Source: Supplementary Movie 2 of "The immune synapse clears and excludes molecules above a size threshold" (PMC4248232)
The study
The authors add fluorescent dextrans of different sizes to the medium around human natural killer (NK) cells and image them at the immune synapse, the contact an NK cell makes with another cell or with an activating surface, to test whether the contact acts as a seal.

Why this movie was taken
It follows dextran at the contact between a primary human NK cell and a glass slide coated with MICA-Fc and ICAM1-Fc, proteins that stimulate NK cells. Texas Red-labelled 4 nm dextran and fluorescein-labelled 32 nm dextran were both in the medium; this movie shows only the 32 nm dextran (the 4 nm channel is Movie 1). The cell itself is not labelled. Live TIRF microscopy, which images only a thin layer next to the slide. Grey is dextran fluorescence in 8-bit images; a HiLo look-up table paints pixels below 32 a.u. blue and above 223 a.u. red. Single panel, one image every 20 s for about 5 min (15 frames), no printed clock. Scale bar 10 µm.

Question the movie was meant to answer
Does the 32 nm dextran signal at the cell–slide interface change over time during contact, and if so where and when?

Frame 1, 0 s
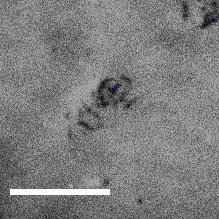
A primary human NK cell is meeting a surface that imitates a stressed target: MICA engages its activating receptor NKG2D, and ICAM-1 engages the integrin LFA-1. In other work, LFA-1 anchors and spreads the contact, actin pushes the membrane outward, and NKG2D signalling helps direct lytic granules to the synapse for perforin and granzyme release. NKG2D–MICA pairs span roughly 15 nm and LFA-1–ICAM-1 about 40 nm, so the cleft is comparable in width to the 32 nm dextran. The experiment asks whether that cleft admits or excludes such a large molecule.

The unlabelled cell shows itself by displacing fluorescent medium from the thin TIRF layer. At this first time point it already touches the slide, but only in patches: a contact about 3–4 µm across has a broken rim of low dextran and a central spot below 32 a.u., while a fainter, ring-like patch lies beside it, probably another foothold of the same cell. Dextran remains between these sites, so close apposition is local and incomplete, consistent with early attachment. Part of another contact sits at the field edge. Low signal could mean size exclusion or simply less fluid under the membrane; this channel alone cannot separate them.

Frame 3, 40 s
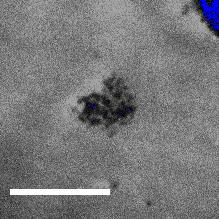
The NK cell is passing from tentative probing to a broader, more continuous contact. Its first footholds did not hold: by 20 s dextran had refilled the original ring and its central low spot, leaving only thin, branched patches of close membrane. By 40 s the cell had re-engaged across a lobed area about 6 µm wide, joining the two sites, which supports their belonging to one cell. Probably the membrane lifted and landed again until enough LFA-1–ICAM-1 and NKG2D–MICA bonds formed for actin-driven spreading.

A 32 nm dextran should diffuse across an open gap this wide within seconds, so the pattern probably tracks the membrane's changing fit to the slide. That fit is still uneven, with mottled signal and only small spots below 32 a.u. The contact at the field edge has advanced further: dextran falls below threshold across most of its visible area while the surrounding medium stays bright, so the loss is local to the contacts. Size exclusion remains unproven here.

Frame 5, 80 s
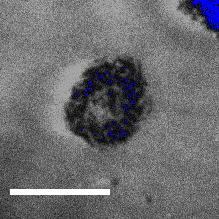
The NK cell has committed to spreading, building a close-fitting outer ring around a looser centre. By 60 s the lobed contact had become a nearly round footprint with a scalloped, finger-like edge, probably actin protrusions landing on fresh ligand. By 80 s that edge is smoother and the contact is about 8–9 µm across, with an area that has tripled since 40 s. The margins have advanced at roughly 3 µm per minute on average, unevenly but in every direction. In other work, NKG2D ligation drives such all-round spreading with a ring of actin at the edge (PMC2707003).

Dextran falls below threshold in scattered spots throughout the ring, so the ring is tightening as it widens. The off-centre middle instead regains dextran, including where the membrane was close at 40 s, so that early contact has loosened. The membrane there may arch upward as adhesion concentrates peripherally, as in the integrin-rich rings of other synapses. Dextran could be trapped in this pocket or still entering through gaps; the image cannot distinguish them, nor does it show granule release.

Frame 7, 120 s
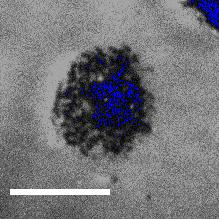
The NK cell has begun closing the middle of its contact while still spreading, so the tight-ring, loose-centre layout of 80 s was transient. By 100 s close membrane had split the loose centre, leaving two dextran pockets; by 120 s one pocket was gone, the other had shrunk, and a nearly continuous patch about 4–5 µm across lay mostly below 32 a.u. Most central dextran was therefore not permanently trapped. It probably drained sideways as the membrane flattened, perhaps as NKG2D–MICA and LFA-1–ICAM-1 bonds accumulated and actin pressed the membrane down. One pinpoint of dextran remains inside the tight patch, at the same place on the slide as at 100 s.

The footprint is now about 10–11 µm across, with a notched, fringed edge that has advanced least beside the tight patch. Dextran is already under 40% of the medium level over about 59 µm², most of the footprint, so close apposition is wider than the below-threshold patch. The outer zone remains mottled and its below-threshold spots are sparser, probably because new protrusions touch down only intermittently. The deepest loss is thus becoming central and coherent, but whether the cleft sieves by size or simply holds less fluid still needs the 4 nm channel.

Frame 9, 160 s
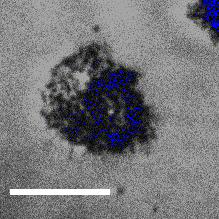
The NK cell has stopped spreading evenly and become lopsided, pushing a loosely fitted front outward while its tight contact sits toward the opposite side. Measured against specks stuck to the slide, since the field drifts by more than 1 µm, the loose margin advanced about 2 µm while parts of the other margins withdrew by about 1 µm. This resembles early polarisation or crawling, probably with new actin protrusions at the front and established LFA-1–ICAM-1 adhesion behind. In other work LFA-1 ligation alone gives asymmetric spreading, whereas adding MICA imposes symmetry and a stop signal (PMC2707003).

The tight central patch proved dynamic: by 140 s some dextran had reappeared within it and the lowest signal lay in an outer crescent. By 160 s a broader low-dextran area, about 6–7 µm across, has fewer pixels below threshold. The refilling is slight, because the area under 40% of the medium level held at about 58 µm², and a slightly brighter medium may explain part of it: the field-edge contact lost below-threshold pixels too. The central pinpoint has brightened almost to the medium level without moving on the slide, so it probably communicates with medium again. A larger bright pocket lies where new front meets tight contact, probably fluid under arched or incompletely landed membrane.

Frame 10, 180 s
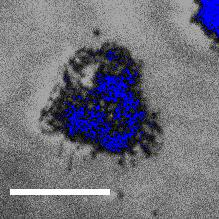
The NK cell is consolidating its contact: the membrane now fits closely over most of the footprint, and the loose front is being given up rather than extended. Below-threshold dextran, scattered at 160 s, has merged into a broad horseshoe about 7–9 µm across around a mottled middle. It still covers only about a third of the footprint, but the area under 40% of the medium level has also jumped, from about 58 to 69 µm². The central pinpoint has faded yet keeps its place. The surrounding medium dimmed by only about 5%. Because the contact at the field edge deepened too, a small focus or background shift may exaggerate the loss.

After allowing for drift, part of the loose margin has withdrawn by about 1 µm, while new membrane has landed on the adjacent flank with its own low-dextran spot. The 160 s front was therefore not sustained crawling; protrusion has probably shifted along the edge as actin reorganised. Fine strands beyond the opposite margin could be retraction fibres or filopodia. The large pocket persists, so the low-dextran zone does not yet span the contact. Size exclusion remains untested by this channel alone.

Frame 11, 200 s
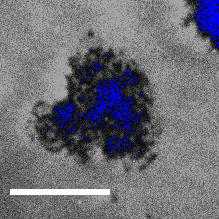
The NK cell is rearranging its contact at nearly constant depth: the membrane has closed the large pocket but loosened slightly elsewhere. Where dextran had been nearly as bright as the medium, the membrane now lies close though mottled, while the loose margin just outside it has withdrawn about 1 µm, leaving a medium-filled notch. The pocket's fluid probably drained through this opening edge.

The below-threshold horseshoe has meanwhile broken into three patches, its area roughly halving. One covers part of the formerly mottled middle, and a bright cleft has opened at one margin. The break is shallow, however. Dextran between the patches rose only a little above the threshold, and the area under 40% of the medium level is still one connected region, slightly larger at about 73 µm². The cell has therefore not split its contact; its membrane probably lifted or ruffled slightly in places. Because the field-edge contact stays deeply below threshold, a global focus or background shift is unlikely to explain the break.

Allowing for drift, new lobes have landed 1–2 µm beyond several former margins, some with looped rims around brighter interiors, probably actin protrusions touching down edge-first. Coverage is growing, but the fit remains reversible, and size selectivity is still untested here.

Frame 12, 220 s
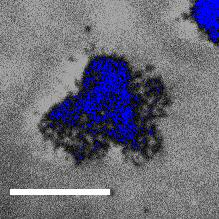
The NK cell is deepening its contact while shifting its outline, so tightening and remodelling go on together. Below-threshold dextran, in three patches at 200 s, now fills one coherent three-armed area spanning about 8–9 µm, including a formerly mottled flank, with only small residual dextran spots near its centre. This deepest zone has doubled, to about 33 µm², whereas the wider area under 40% of the medium level is unchanged at about 73 µm². The change is therefore a closer fit within membrane already near the slide, rather than new coverage. The field-edge contact and the medium barely changed, which argues for a local change in membrane fit. The central pinpoint still sits at its original place on the slide.

Allowing for drift, the cell has withdrawn 1–2 µm along one side, where tight contact now nearly abuts bright medium and small isolated spots may be adhesion remnants. The opposite flank has advanced about 2 µm as loose, mottled lobes. Probably actin protrusion continues there while retraction and accumulating bonds flatten the older membrane. One margin has also lifted, leaving a new medium-filled notch as the former cleft nearby closed. The boundary of the low-dextran zone is therefore still moving.

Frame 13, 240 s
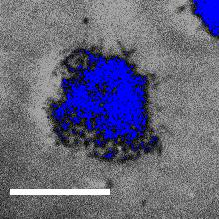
The NK cell has compacted its close contact: the arms seen at 220 s have filled in to form a solid polygon about 8 µm on each side, mostly below 32 a.u., with only small dextran spots left near its middle. The gain is in depth more than reach. The below-threshold zone grew from about 33 to 51 µm², while the area under 40% of the medium level changed little, to about 75 µm². The field-edge contact changed little and the medium dimmed by only about 4%, so membrane fit probably explains most of the deepening, although dimming helps pixels near the threshold across it.

Allowing for about 0.8 µm of drift, the flank that was advancing has reversed. Its outer lobe withdrew about 2 µm, while its inner part became tight, leaving an abrupt margin with medium and fine strands nearby, probably retraction fibres. On the opposite, recently withdrawn side, membrane has landed again 1–2 µm outward, including a loop around a brighter interior. The medium-filled notch has mostly closed under mottled membrane.

Probably actin protrusion keeps relocating around the edge while bonds accumulate beneath the stable body. Dextran loss is now broad and central, but the periphery remains leaky or loosely apposed.

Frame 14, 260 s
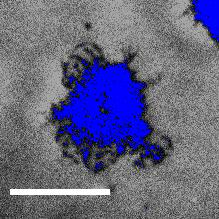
The NK cell keeps tightening the middle of its contact while its edge goes on exploring. The polygon seen at 240 s is now almost uninterrupted below 32 a.u., and close fit has spread about 1 µm into the formerly mottled flank beside it. Residual dextran has shrunk mainly to a small central cluster. Its strongest spot has kept the same place on the slide since 100 s while the cell's outline shifted by 1–2 µm around it. A feature fixed to the glass that props up the membrane, or a stable membrane dome, therefore fits better than fluid newly isolated by the closing contact; a vesicle moving with the cell is less likely, and nothing here shows granule release.

Allowing for about 0.5 µm of drift, three loose lobes have landed roughly 1 µm farther out, two with looped or arched rims, while membrane between two of them withdrew about 1 µm and let medium back in. Fine strands stayed nearly fixed to the slide as the adjacent body margin pulled back slightly, supporting adherent retraction fibres. Probably accumulating bonds stabilise the centre while actin protrusion and retraction alternate peripherally. The medium did not dim, so the loss remains local, but its size dependence is still unresolved.

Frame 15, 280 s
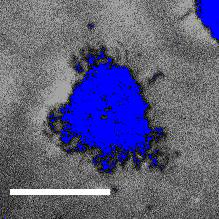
The NK cell is holding a coherent close contact while trimming its loose margins, so the low-dextran zone is becoming more compact without covering much more slide. Its body remains almost wholly below 32 a.u. over roughly 9 µm, and tight fit has filled part of one mottled flank. The long-lived central spot has gone from its place, and a few fainter spots now lie within about 1 µm of it, so small pockets under the membrane still form or persist while others close.

Allowing for about 0.3 µm of drift, one loose lobe and a corner of the tight body withdrew about 1 µm, leaving smoother margins. One fine strand faded while another became clearer as the body receded, consistent with retraction fibres that release at different times. Other lobes landed again or loosened, probably through continuing actin turnover. The medium dimmed by almost a tenth, and a field corner now crosses threshold too, so part of the latest below-threshold gain is not a closer fit.

Across the movie, 32 nm dextran loss began in reversible patches, reached most of its final coverage by 180–200 s, and was continuously below threshold across the central body by about 240 s, with a leaky edge; comparison with 4 nm dextran must decide whether this is sieving.

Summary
An NK cell grips stress-ligand-bearing targets through LFA-1 and NKG2D, and actin spreads its membrane over them. Here the unlabelled cell is seen only through the 32 nm dextran it displaces or excludes from the thin TIRF layer. At 0 s it touched the slide in small patches, and by 20 s some had let dextran back in. It re-engaged by 40 s and spread at about 3 µm per minute per margin to 8–9 µm at 80 s and 10–11 µm by 120 s. Close apposition followed: dextran fell under 40% of the medium level over about 59 µm² at 120 s, 69 µm² at 180 s and 76–81 µm² at 280 s, in essentially one connected region. The deepest, below-threshold zone fluctuated more. It loosened slightly at 140–160 s, formed a horseshoe at 180 s, broke up shallowly at 200 s and became a solid body 8–9 µm across from 240 to 280 s, while loose lobes advanced and withdrew around it. Accumulating adhesive bonds and actin forces probably drove this, but neither was imaged.

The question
Yes. The 32 nm dextran signal fell at the interface over several minutes, patchily and reversibly at first. Loss was confined to small patches at 0 s, partial under most of the footprint and deepest in one inner patch at 120 s, near its final coverage by 180–200 s, and deep and continuous over the contact body at 240–280 s. The periphery stayed mottled. The medium dimmed by nearly a fifth from 160 to 280 s, which exaggerates late threshold crossing, but the loss persists when measured against the medium. This channel alone cannot separate size exclusion from less fluid. The companion movie of the same cell shows that 4 nm dextran also falls beneath the contact, in a similar pattern, but to about 40–45% of the medium under the tight body, where 32 nm dextran is at or below about a quarter. A thinner fluid layer therefore probably contributes, and the larger dextran appears more depleted. Each channel's display scaling and background offset are unknown, and values below threshold are masked, so this supports size selectivity without measuring it.

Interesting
First, spreading, coverage and depth follow different schedules: the outline was near full width by 120 s, close coverage levelled off by about 200 s, and the deepest zone kept growing to 280 s. Spreading and cleft narrowing may need different machinery. I am confident of the order in this cell, not of the mechanism. Membrane-labelled cells could be imaged with both dextrans while actin, LFA-1 or NKG2D is perturbed.

Second, one small dextran spot kept the same place on the slide from 100 to 260 s while the cell shifted around it, brightened with the loosening at 160 s, and was gone at 280 s. It could be a membrane dome, or membrane propped up by a feature on the glass; a link to secretion is speculative. I am sure of its position, but unsure what it is. Photobleaching it would test exchange with the medium, and a membrane dye with a granule marker would test the other possibilities.

Third, looped lobes and fine strands come and go around a steadier body. They are probably edge-first protrusions and retraction fibres (moderate confidence), which could make the rim leaky. Faster TIRF of LifeAct and membrane alongside dextran would show whether dextran enters there.

